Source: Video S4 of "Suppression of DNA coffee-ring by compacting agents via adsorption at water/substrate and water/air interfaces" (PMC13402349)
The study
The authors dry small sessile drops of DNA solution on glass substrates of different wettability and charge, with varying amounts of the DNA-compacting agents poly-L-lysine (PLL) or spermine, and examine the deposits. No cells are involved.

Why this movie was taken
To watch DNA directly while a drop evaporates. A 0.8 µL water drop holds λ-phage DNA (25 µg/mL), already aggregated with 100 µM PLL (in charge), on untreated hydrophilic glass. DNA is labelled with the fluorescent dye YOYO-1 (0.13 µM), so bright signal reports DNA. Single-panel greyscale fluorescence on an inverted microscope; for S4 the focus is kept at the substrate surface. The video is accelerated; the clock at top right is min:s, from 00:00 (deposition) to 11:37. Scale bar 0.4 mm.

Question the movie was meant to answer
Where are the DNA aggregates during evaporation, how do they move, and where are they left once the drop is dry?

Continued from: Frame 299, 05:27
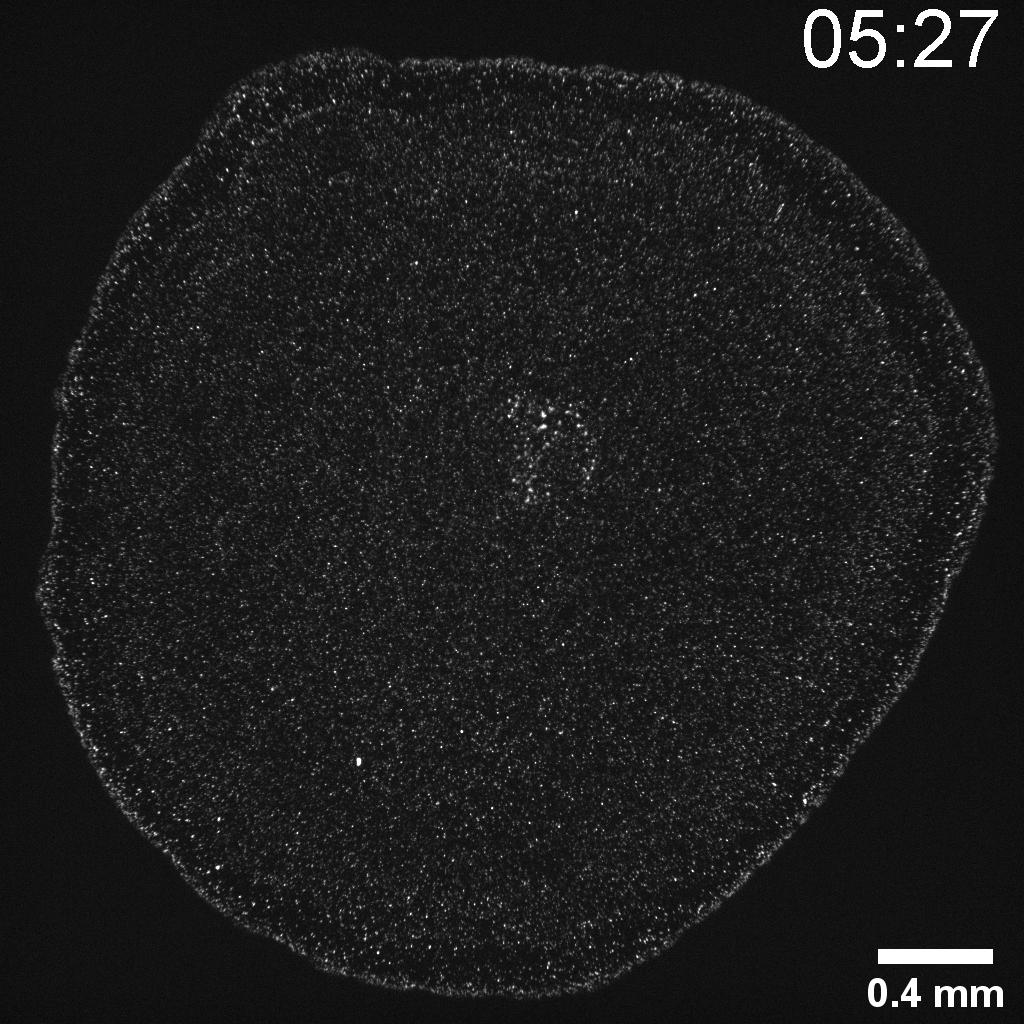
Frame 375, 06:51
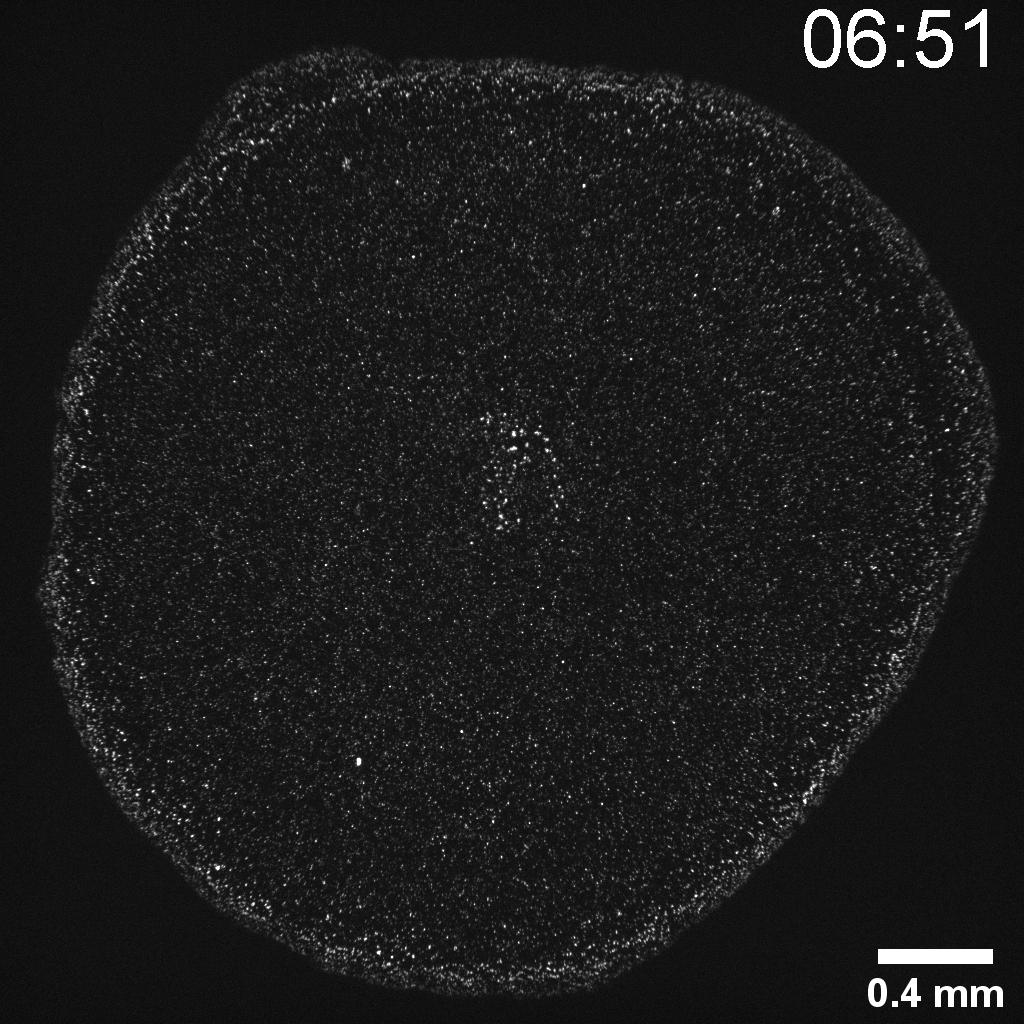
Outward flow in the thinning drop now packs DNA into a real deposit along the edge. The thin beaded line becomes a band roughly 0.1–0.15 mm wide around most of the margin, while the interior grows sparser and the depleted zone mostly fills, leaving a narrow gap in places. The footprint keeps its outline, but at the bulging lobe the densest DNA lies across its base, perhaps because liquid there has thinned too far to carry large aggregates to the edge.

The central patch hardly moves until about 06:10, then shifts almost as a unit by roughly 0.13 mm toward the drop's centre, in several jerks of 20–25 µm within about 2 s, separated by near rest. The large clump stays fixed, ruling out a stage move, so the patch is mobile. Its inward path does not fit simple radial flow; uneven evaporation could drive it, and the jerks suggest liquid that is held and then slips, though what holds it is not visible.

The bright aggregate that had been accelerating outward travels another 0.1 mm, then stops near 06:20, probably caught by the glass.

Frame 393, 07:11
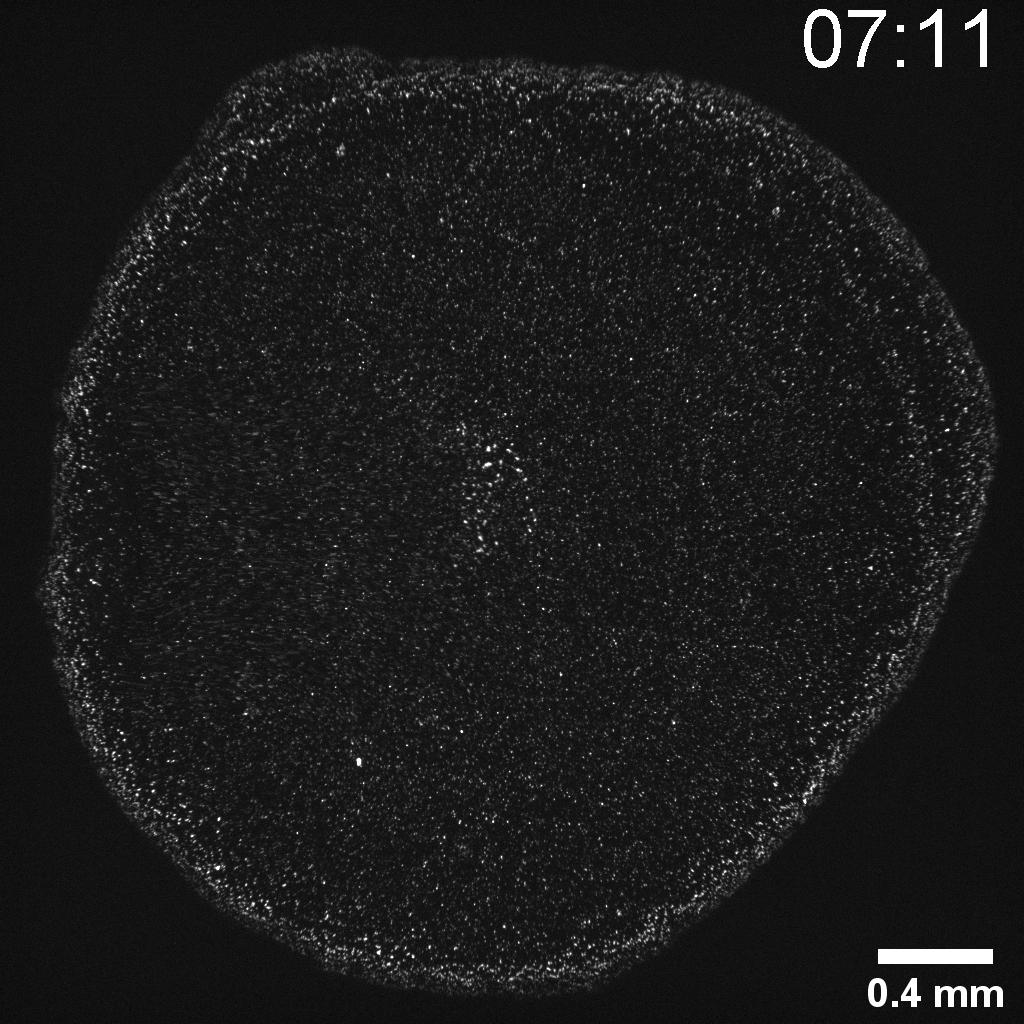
The thinning drop begins to let go of its left margin. At 07:11 a DNA-poor strip roughly 0.2 mm wide opens just inside the left ring, and beyond it interior aggregates are drawn into streaks perpendicular to the rim. Streaks alone do not give a direction, but the gap behind them shows liquid pulling away from the edge and sweeping loose DNA inward. The ring itself stays where it was and thickens little if at all, so its aggregates are probably already stuck to the glass. Around the rest of the margin no such gap is seen.

Before that the liquid moves in fits. The central patch travels about 0.11 mm in 20 s, keeping its overall form. Most of this comes as a burst between 06:51 and 06:58, at more than 10 µm/s, followed by about 9 s of near rest and another short move. Many specks on the patch's right make the same largest jump while those toward the near rim do not, so a local stream of liquid carries the patch. Its path skirts the drop's centre, toward the left and lower left. Uneven drying of a very thin film could cause this.

The large clump and several smaller aggregates stay fixed throughout, supporting adsorption. Near the lobe, one aggregate creeps about 40 µm outward.

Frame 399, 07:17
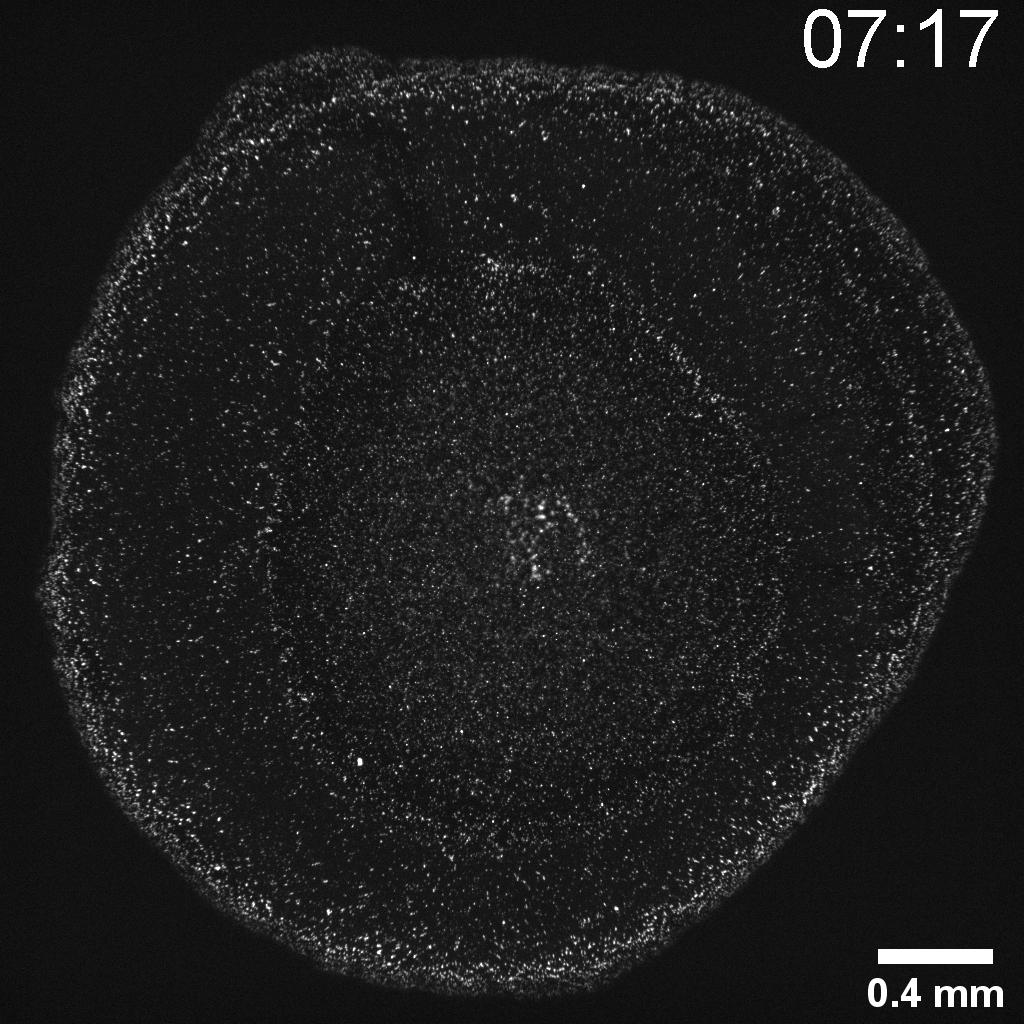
The thinned drop abruptly gives up its outer footprint, and the remaining liquid pulls inward in about 6 s, probably because its film became thin enough to dewet. The retreat leads on the left, where by 07:13 it has covered roughly 0.7 mm; the top and right follow by 07:15, then it nearly stops. A DNA-lined contour about 1.8 × 2 mm probably marks the new liquid edge, although the liquid surface itself is invisible.

The central patch records this order: it moves about 0.25 mm rightward, then 0.12 mm down and slightly back, then barely 0.03 mm. Mobile DNA gathers as a denser, blurrier haze, as expected if the liquid has become deeper.

The retreat sorts held from loose DNA. The outer band stays behind almost whole, as do the large clump beside the contour and the bright aggregate that had stopped earlier, strong evidence for adhesion to the glass. In the newly exposed zone only about a third to a half of the specks keep the place they had before the retreat; others there were dropped as the film withdrew, and the rest were swept inward.

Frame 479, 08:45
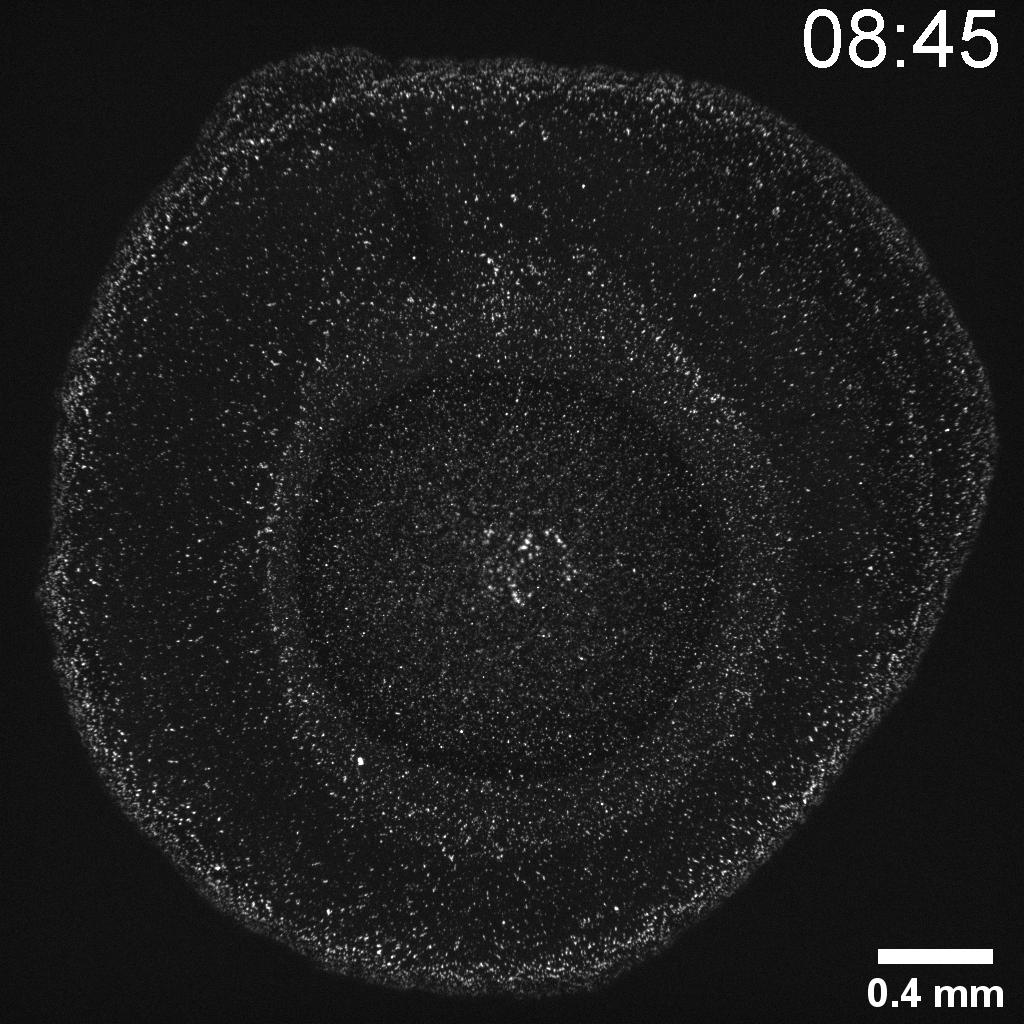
The remaining liquid, after its abrupt retreat, keeps shrinking far more slowly and leaves DNA on the glass. The contour at 07:17 stays in place as a deposit, while a rounder, DNA-poor boundary draws inward to about 1.4 mm across. Liquid at the left is nearly at rest at first, but the top edge keeps receding from the start, at about 4–5 µm/s on average. A band of fine aggregates, partly in radial rows, fills the gap, from roughly 0.15 mm wide on the left to 0.4 mm at the top. Outside the boundary more than nine in ten of them stay put, whereas inside it only about one in five does so over 20 s. This supports a receding liquid edge that drops aggregates as it passes, with the DNA-poor rim probably its thin wedge, rather than an edge still held at the old contour.

The central patch shifts about 0.12 mm down and slightly left, toward the middle of this smaller region, slowing from around 3 to 1 µm/s. It keeps its form, so it is still carried by liquid that withdraws mainly from the top. Surrounding haze resolves into sharper specks, as expected if the layer is thinning.

The large clump and outer DNA ring do not move, consistent with adhesion to already dried or nearly dried glass.

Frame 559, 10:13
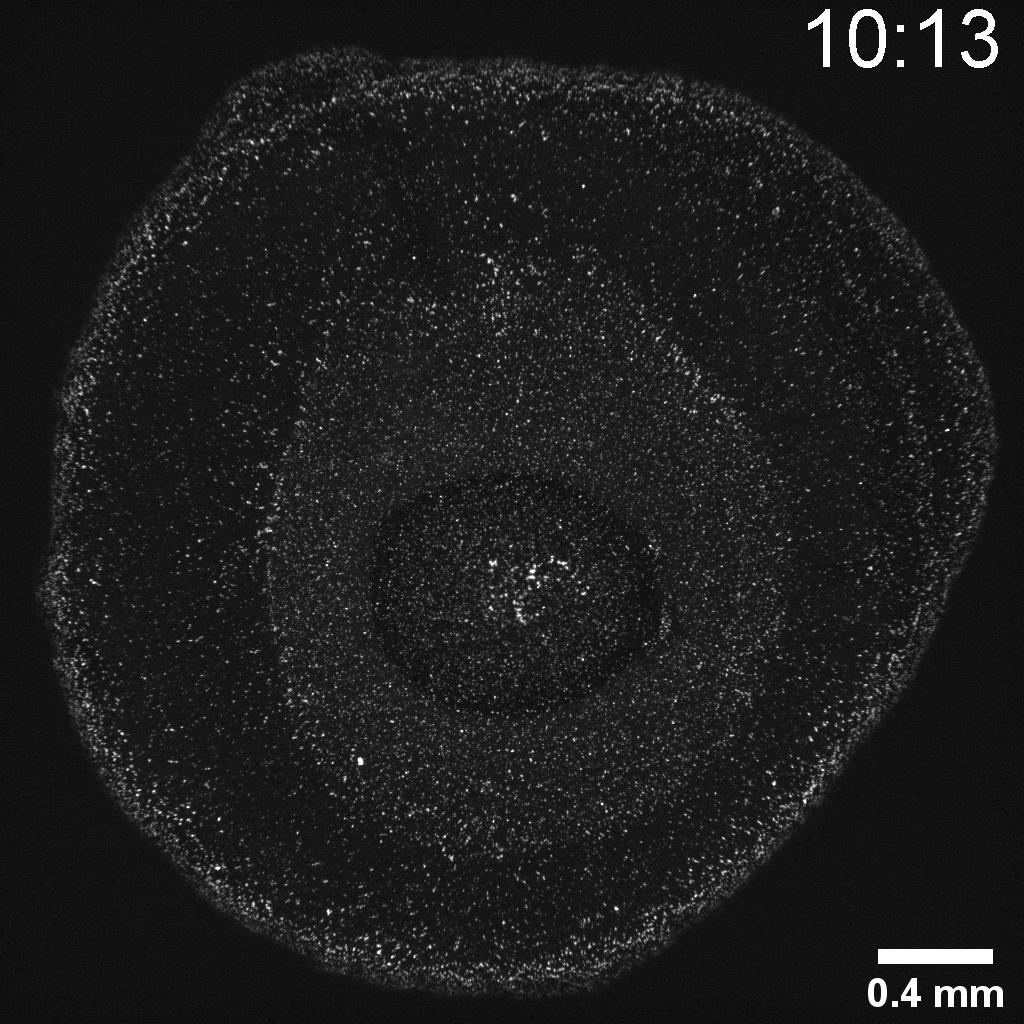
The remaining liquid pool keeps evaporating with its edge receding smoothly, and it coats the glass with DNA as it withdraws. The DNA-poor boundary shrinks from about 1.4–1.5 mm across to 1.0 × 0.8 mm, moving at roughly 2.5–4 µm/s and farthest from the top. The area it vacates is a fairly even carpet of fine aggregates rather than a heaped ring. Most of this carpet is laid down at the moving edge: at a given spot only about 10–30% of its specks are in place beforehand, and the rest arrive and stay within roughly half a minute as the edge passes. Outward flow into the thin edge of the pool probably brings them, and capture by the glass probably keeps pace with the slow retreat, so no heavy ring forms.

The central patch is still mobile but slower: its upper part moves about 0.1 mm down and its lower tip only about 0.06 mm, so it flattens. Late on, the right edge recedes more slowly than the left, the patch shifts and stretches rightward, and a small cluster of DNA appears beside that edge. Local pinning there, with flow feeding it, would explain all three. The large clump and outer DNA ring stay fixed.

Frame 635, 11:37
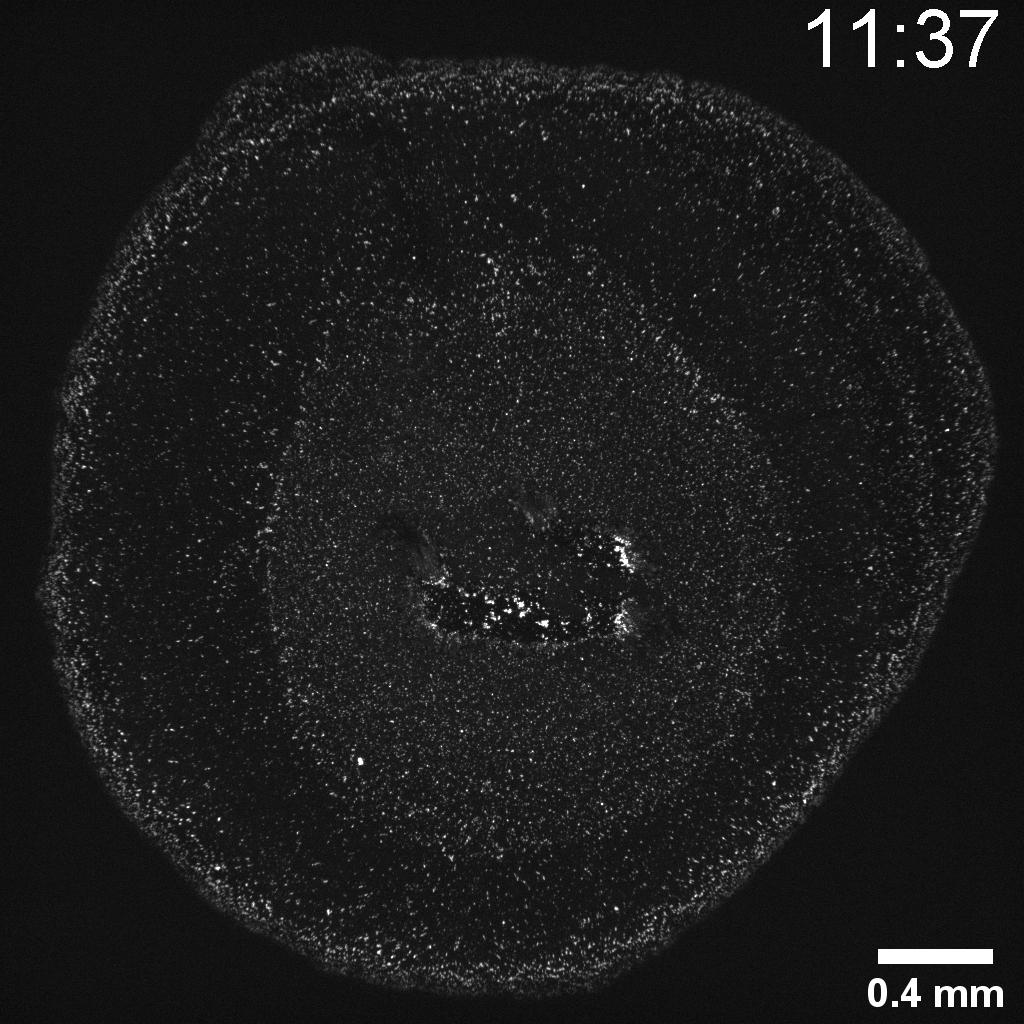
The last liquid dries and sets the final DNA pattern. Until about 10:55 the pool narrows mainly from top and bottom, to roughly 0.8 × 0.5 mm, because its left and right ends are probably pinned. DNA collects at two spots on the right edge, and the central patch stretches toward the upper one, supporting flow that feeds pinned points.

Between 10:55 and 11:08 the pool's upper middle collapses quickly. The remaining liquid probably breaks into a lower strip and an upper-right pocket, splitting the patch between them. Streaked aggregates at 11:08 show the strip was still moving; from about 11:18 nothing shifts, so the drop is effectively dry. These pockets hold bright clumps on DNA-poor ground, probably because the shrinking liquid swept fine aggregates together. Feathery trails at former tether points may be dragged residue.

The large clump is still where it stopped early in the drying. DNA thus ends in several places: a modest outer ring with roughly a quarter of the YOYO-1 signal, scattered aggregates, the halted-edge contour, a fine carpet and central clumps, a mix of adsorption and edge transport rather than a simple coffee ring.

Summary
Λ-DNA condensed by poly-L-lysine behaves here as particles carried by an evaporating liquid and caught, to varying degrees, by glass. YOYO-1 shows aggregates throughout the drop from 00:00. Spreading essentially ends by 00:11, leaving a pinned, thin cap about 3.3 mm wide. By 01:17 outward flow, probably driven by evaporation, streams aggregates rimward at several µm/s near the edge and starts a beaded DNA line there. A DNA-rich inner band borders a sparse near-rim zone by 02:31; the band moves outward and fades by 05:27. Some aggregates accelerate outward as the layer presumably thins, while the large clump stops by about 01:40. The rim deposit widens to 0.1–0.15 mm by 06:51. From 07:11 to 07:17 the liquid abruptly retreats to a contour about 1.8 × 2 mm, leaving the rim DNA and many aggregates behind. The remaining pool shrinks slowly, laying down a fine carpet at its moving edge, then breaks up around 11:00. Nothing moves after about 11:18.

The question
Largely answered for DNA near the glass. The final locations are clear at 11:37: a modest outer ring, scattered aggregates between ring and contour, a fine carpet inside the contour, and bright central clumps. This is not a simple coffee ring. Mobile aggregates in focus move outward until about 06:50, apart from the central patch's late inward drift, yet most DNA stays in the interior. Capture is gradual: over 44 s about half of the aggregates within 0.15 mm of the rim hold their place by 03:59, against only 10–20% of those in the interior up to 06:10. In the zone exposed at 07:17 about a third to a half had not moved; the carpet forms mostly as the later edge passes. Height is not resolved, because focus stays at the glass, and adsorption is inferred from aggregates that stay put. Signal brightness gives only a rough DNA fraction. The substrate is very probably the hydrophilic one: the study's hydrophobic-glass movie shows a different drop, only 1.7 mm wide and drying over about 20 min.

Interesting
1. The central DNA patch keeps its form from about 06:10 to 08:45 while moving several tenths of a millimetre, at first in jerks. Neighbouring specks shared the largest jump, so a common flow is enough to explain it; DNA–PLL bridges may add to it. Confidence in linkage is low. Tracking it beside inert beads, or adding salt or DNase, would test it.

2. The inner DNA band (02:31–05:27) may mark a recirculating, Marangoni-like flow, as inner rings do in some other drops (PMC9536018). No inward stream is seen at the glass, so any return flow must lie higher. Confidence is low to moderate for circulation and low for its cause. Tracer beads imaged at several heights, and added surfactant, would test it.

3. The rapidly vacated zone holds sparse aggregates, whereas the slow retreat leaves a carpet with nearly twice the DNA signal per area; individual specks are about equally bright in both. Retreat speed may set how many aggregates the moving edge can drop; settling time and local concentration could also explain it. The contrast is clear, its cause uncertain. Varying humidity and glass charge, then sizing the deposits by AFM, would test it.

